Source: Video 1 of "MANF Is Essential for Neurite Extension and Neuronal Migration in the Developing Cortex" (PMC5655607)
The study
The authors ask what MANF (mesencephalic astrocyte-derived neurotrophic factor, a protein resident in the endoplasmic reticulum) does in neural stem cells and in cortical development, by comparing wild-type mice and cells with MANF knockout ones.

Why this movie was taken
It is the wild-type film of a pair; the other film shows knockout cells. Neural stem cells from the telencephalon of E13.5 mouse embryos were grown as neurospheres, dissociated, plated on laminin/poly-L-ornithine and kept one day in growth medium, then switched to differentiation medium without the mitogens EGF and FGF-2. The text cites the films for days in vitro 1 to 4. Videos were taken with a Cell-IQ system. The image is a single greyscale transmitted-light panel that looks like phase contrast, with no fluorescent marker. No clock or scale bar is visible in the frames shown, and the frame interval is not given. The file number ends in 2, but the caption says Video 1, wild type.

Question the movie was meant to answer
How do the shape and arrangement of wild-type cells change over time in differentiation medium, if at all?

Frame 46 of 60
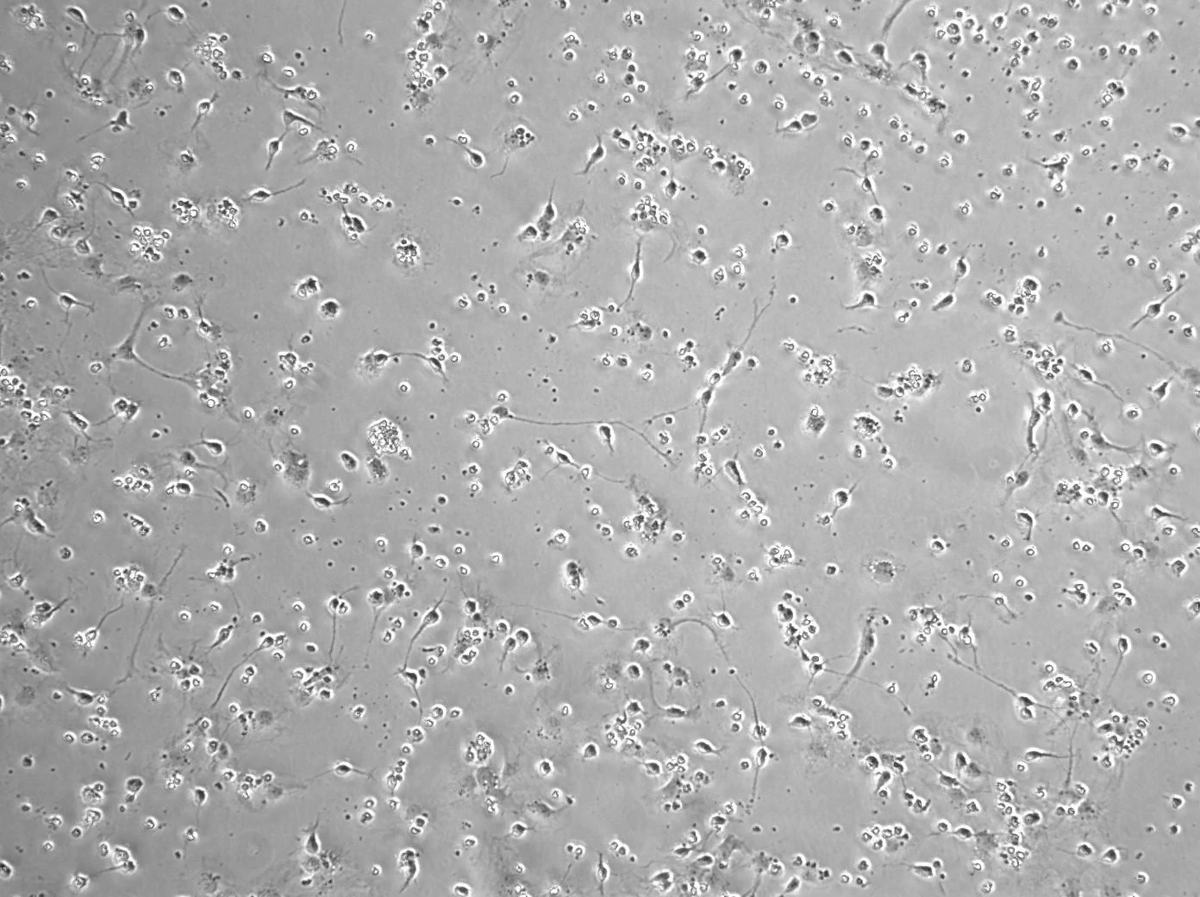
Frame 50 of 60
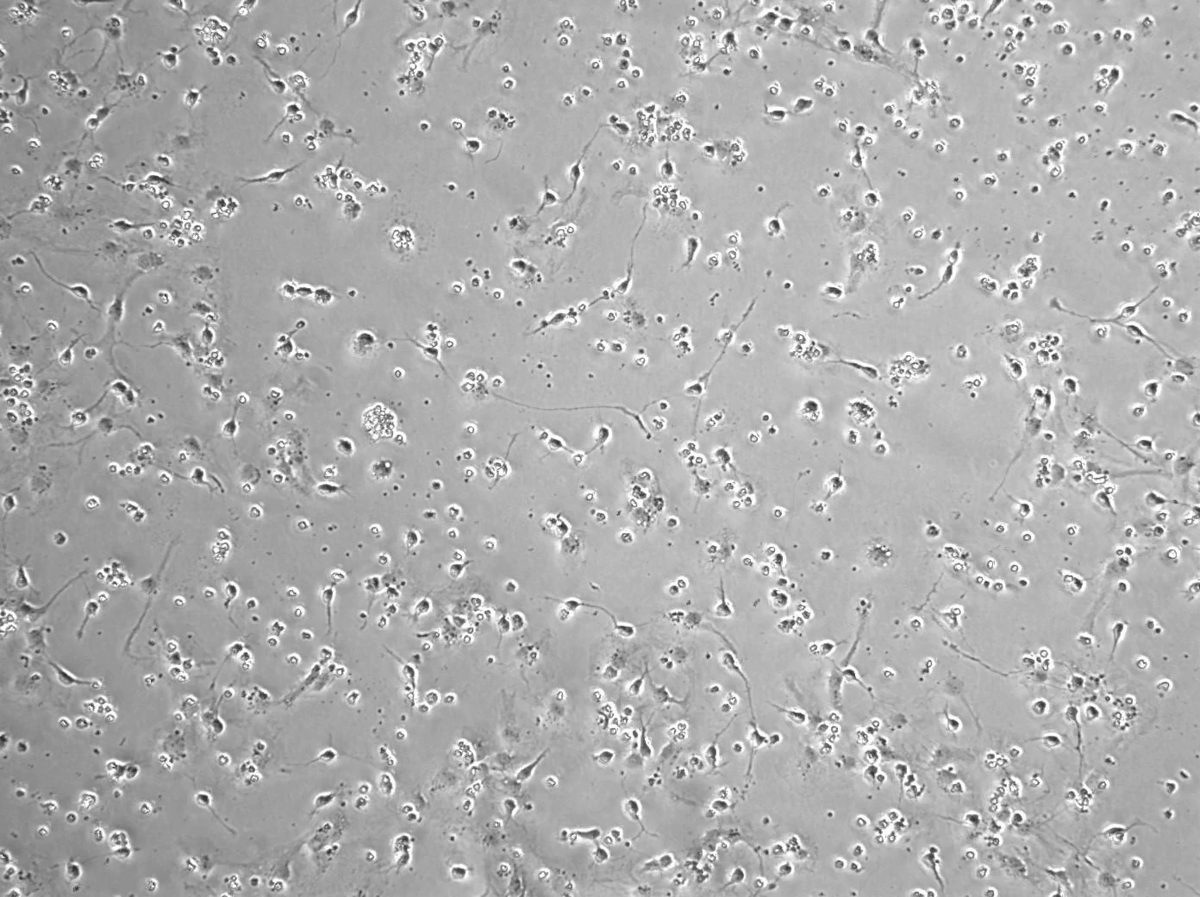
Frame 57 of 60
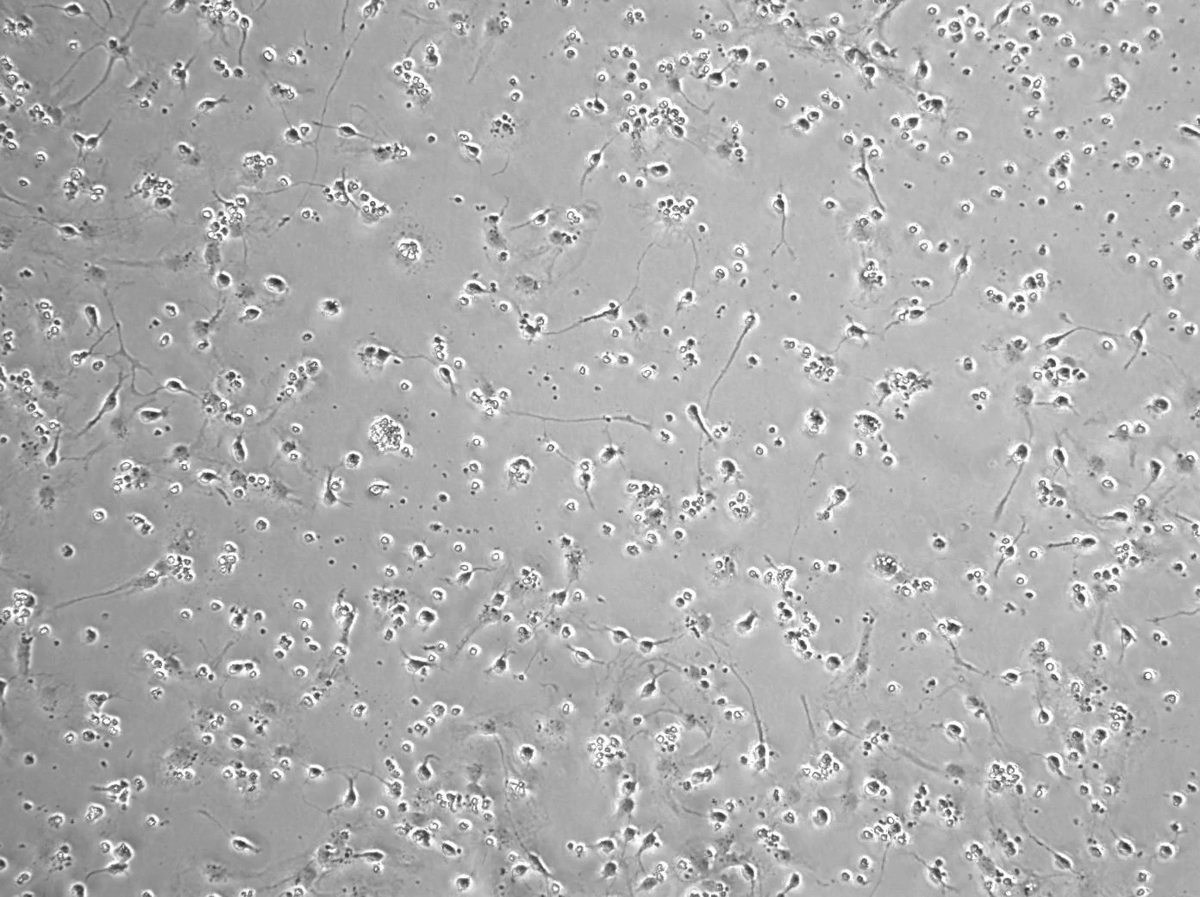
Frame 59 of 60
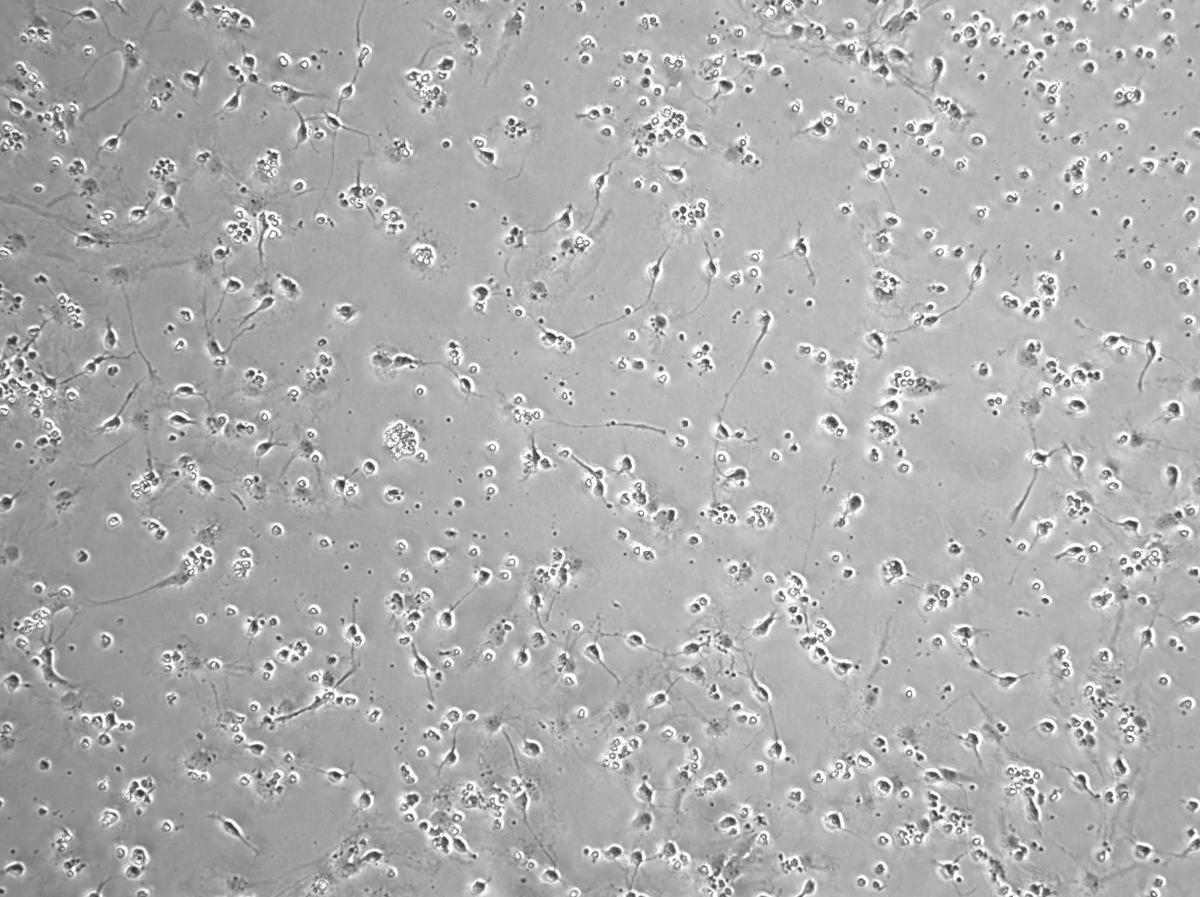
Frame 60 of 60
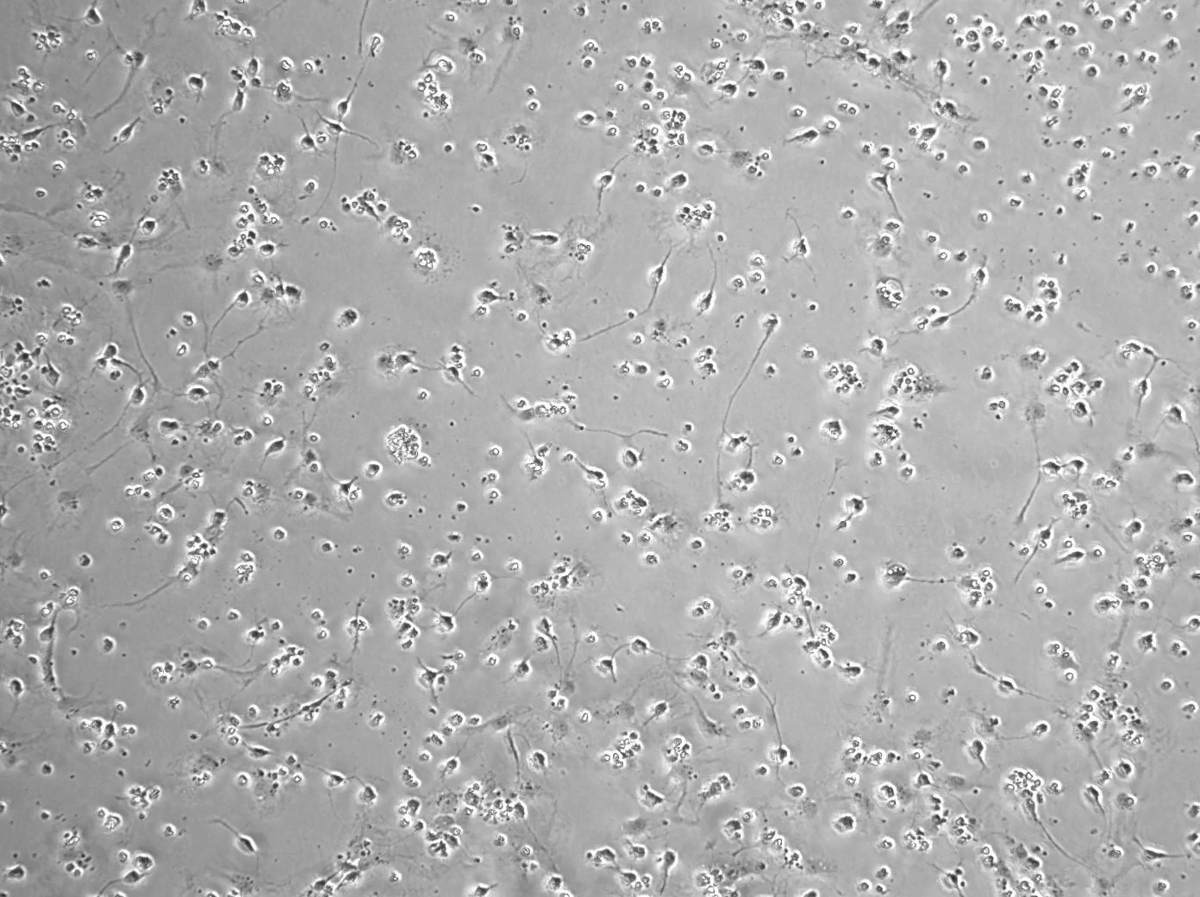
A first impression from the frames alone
A whole cluster of round bodies is displaced as a unit, apparently carried or pulled by polarised cells. Notes 12 and 13 treat this cluster as a fixed target that a soma reaches. In the close-ups the cluster itself moves. Through about frame 51 it lies well to the left of the small stack of round bodies. From frames 53 to 57 the gap shrinks by several round-cell diameters, while that stack and the granular clump keep their mutual spacing, so field drift does not explain it. The long taper from the left edge is drawn out behind it. The pale flattened cell on its other side loses its shaft by frame 54, and the cluster ends about where that cell's soma had been. Round bodies could be adherent cargo pushed by the arriving soma, pulled by the retracting flat cell, or bound to the surface of a cell engulfing them. If this happens often, the rise in clustering could come from motile cells sweeping up passive or dying cells, rather than from division or self-aggregation.

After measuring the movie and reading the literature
A clump of bodies travels with a cell
In one film of mouse neural stem cells turning into neurons and glia, a tight clump of small round, possibly dying, bodies starts to travel when a crawling cell reaches it and moves with that cell for about seven body widths, while its fixed neighbours stay put; what pulls or pushes it is not known.

What moves the cluster was not tested and cannot be from this film: there is no membrane label, death dye or perturbation. What follows is one well-measured event.

Late in the wild-type film a compact set of eight or nine small round bodies lies between a crawling cell on the left and a pale flat cell on the right. After registering the field, the cluster's centre goes from (128,582) in frame 52 to (183,536) in frame 60, 72 pixels or about seven body widths. Four of four fixed objects nearby move 0 pixels and the neighbouring stack no more than 1. A second registration agrees. The bodies stay together in every frame, so the reader's observation stands.

The timing favours the arriving cell. Its process touches at 50-52, its soma abuts at 53, the cluster starts at 53-54, and both advance together with a long tail behind. One bright body rides on the soma. Against this, the flat cell retracts its shaft at the same moment and leads the train, a frame's centroid noise is up to 13 pixels, and the sequence of arrival then motion was seen only once.

How common is it? Among the 14 largest wild-type movers, three distinct clusters clearly travel as units and one weakly; an elongated cell follows its cluster in 2 of 14. In the knockout film about 5 of 14 are travelling clusters, none clearly with an elongated cell behind. A flat cell underneath may therefore be the commoner carrier. Clusters of any kind are seldom still: only 4 of 45 wild-type groups match in place after eight frames, against 60 of 111 singles, partly because groups rearrange. So movement is not rare, which weakens the argument from coincidence. The wider idea, that sweeping raises clustering, is not supported: the grouped fraction is flat in wild type, 0.233 to 0.234, and rises modestly in the knockout, 0.377 to 0.433, by a detector that also counts live cells.

That the bodies are dying is inferred; the paper counts about 15% TUNEL-positive cells at DIV8. I found no mention of cluster movement in the passages read or in Figs 2, 3, 9 and the graphical abstract. The nearest known result is from a close culture: astrocytes from E14 cortical stem cells drag corpses to their soma and become covered by them (PMC3312890). Those astrocytes did not migrate and the cultures were scratched. What is left as new is a ready-made cluster travelling with a migrating cell, a variant of a known behaviour resting on one clear event.

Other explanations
(1) A flat motile cell beneath or beside the cluster carries it, with the arriving soma joining, or both cells act: about 0.25. For: clusters travel without a visible polarised soma in about 5 of 14 knockout tracks; granular sheet among the bodies at 53-55. Against: no cell outline is visible under this cluster before 53. (2) Pulled by the retracting flat cell: about 0.2. For: its shaft vanishes at 53-54, a faint strand seems to run from the cluster to it at 53, it leads the train. Against: from 53 to 54 its soma goes left and up while the cluster goes right, and the gap closes. (3) Living cluster cells moving by themselves: about 0.04. Against: the cluster stays compact and the nearby stack is fixed. (4) Drift, splice or mistracking: about 0.01, excluded by static controls. Wider claim that sweeping raises clustering: not supported. Bright peaks in groups of 5 or more: wild type 0.233 to 0.234 (flat), knockout 0.377 to 0.433; the detector also counts live cells, and no capture of single bodies was counted.

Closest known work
PMC3312890 (opened; Engulfing astrocytes, PLoS One 2012), nearest: E14 mouse cortical stem cells differentiated 8-10 d and filmed after scratch. Astrocyte processes adhere to dead cells and drag them to the cell body; astrocytes become covered in corpses; a video legend describes a neuron pulling a corpse to its soma. Same: neural cells displace and pile up round bodies. Left as new: a ready-made cluster travelling with a translocating cell, whereas their astrocytes 'did not migrate'; unscratched, earlier culture. PMC3422298 (opened): motility sets aggregation of living cells; not passive cargo. PMC5847236 (abstract only): model of cells shoving neighbours. PMC10820749 (abstract only): Mueller glia contact dying cells and often pass them to microglia.

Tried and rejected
Not runnable: membrane label, death dye, blebbistatin, finer frame interval. Template tracking of the stack fails before frame 48 because other cells cross it; those numbers were dropped. A single-body template count of clustering failed its positive control (0 groups of 5 or more although groups are plain). The tracker over-counts: most large 'cluster' movers in wild type are live cells, merges or switches, so its medians (clusters 18.6 px, singles 3.2 px in wild type) are indicative only. Stationarity test, wild type then knockout, still in place after 8 frames: singles 56/126, 78/150, 60/111 and 14/104, 16/91, 7/78; groups 5/56, 6/46, 4/45 and 1/95, 1/77, 1/84. This goes against any claim that loose bodies are generally fixed; the 'singles' class may include live cells. The genotype difference is not claimed: n = 1 film each, different density, and knockout registration was not checked against fixed objects. My first draft said 'at least 4 of 8' knockout movers and 'general in these cultures'; this is narrowed here.

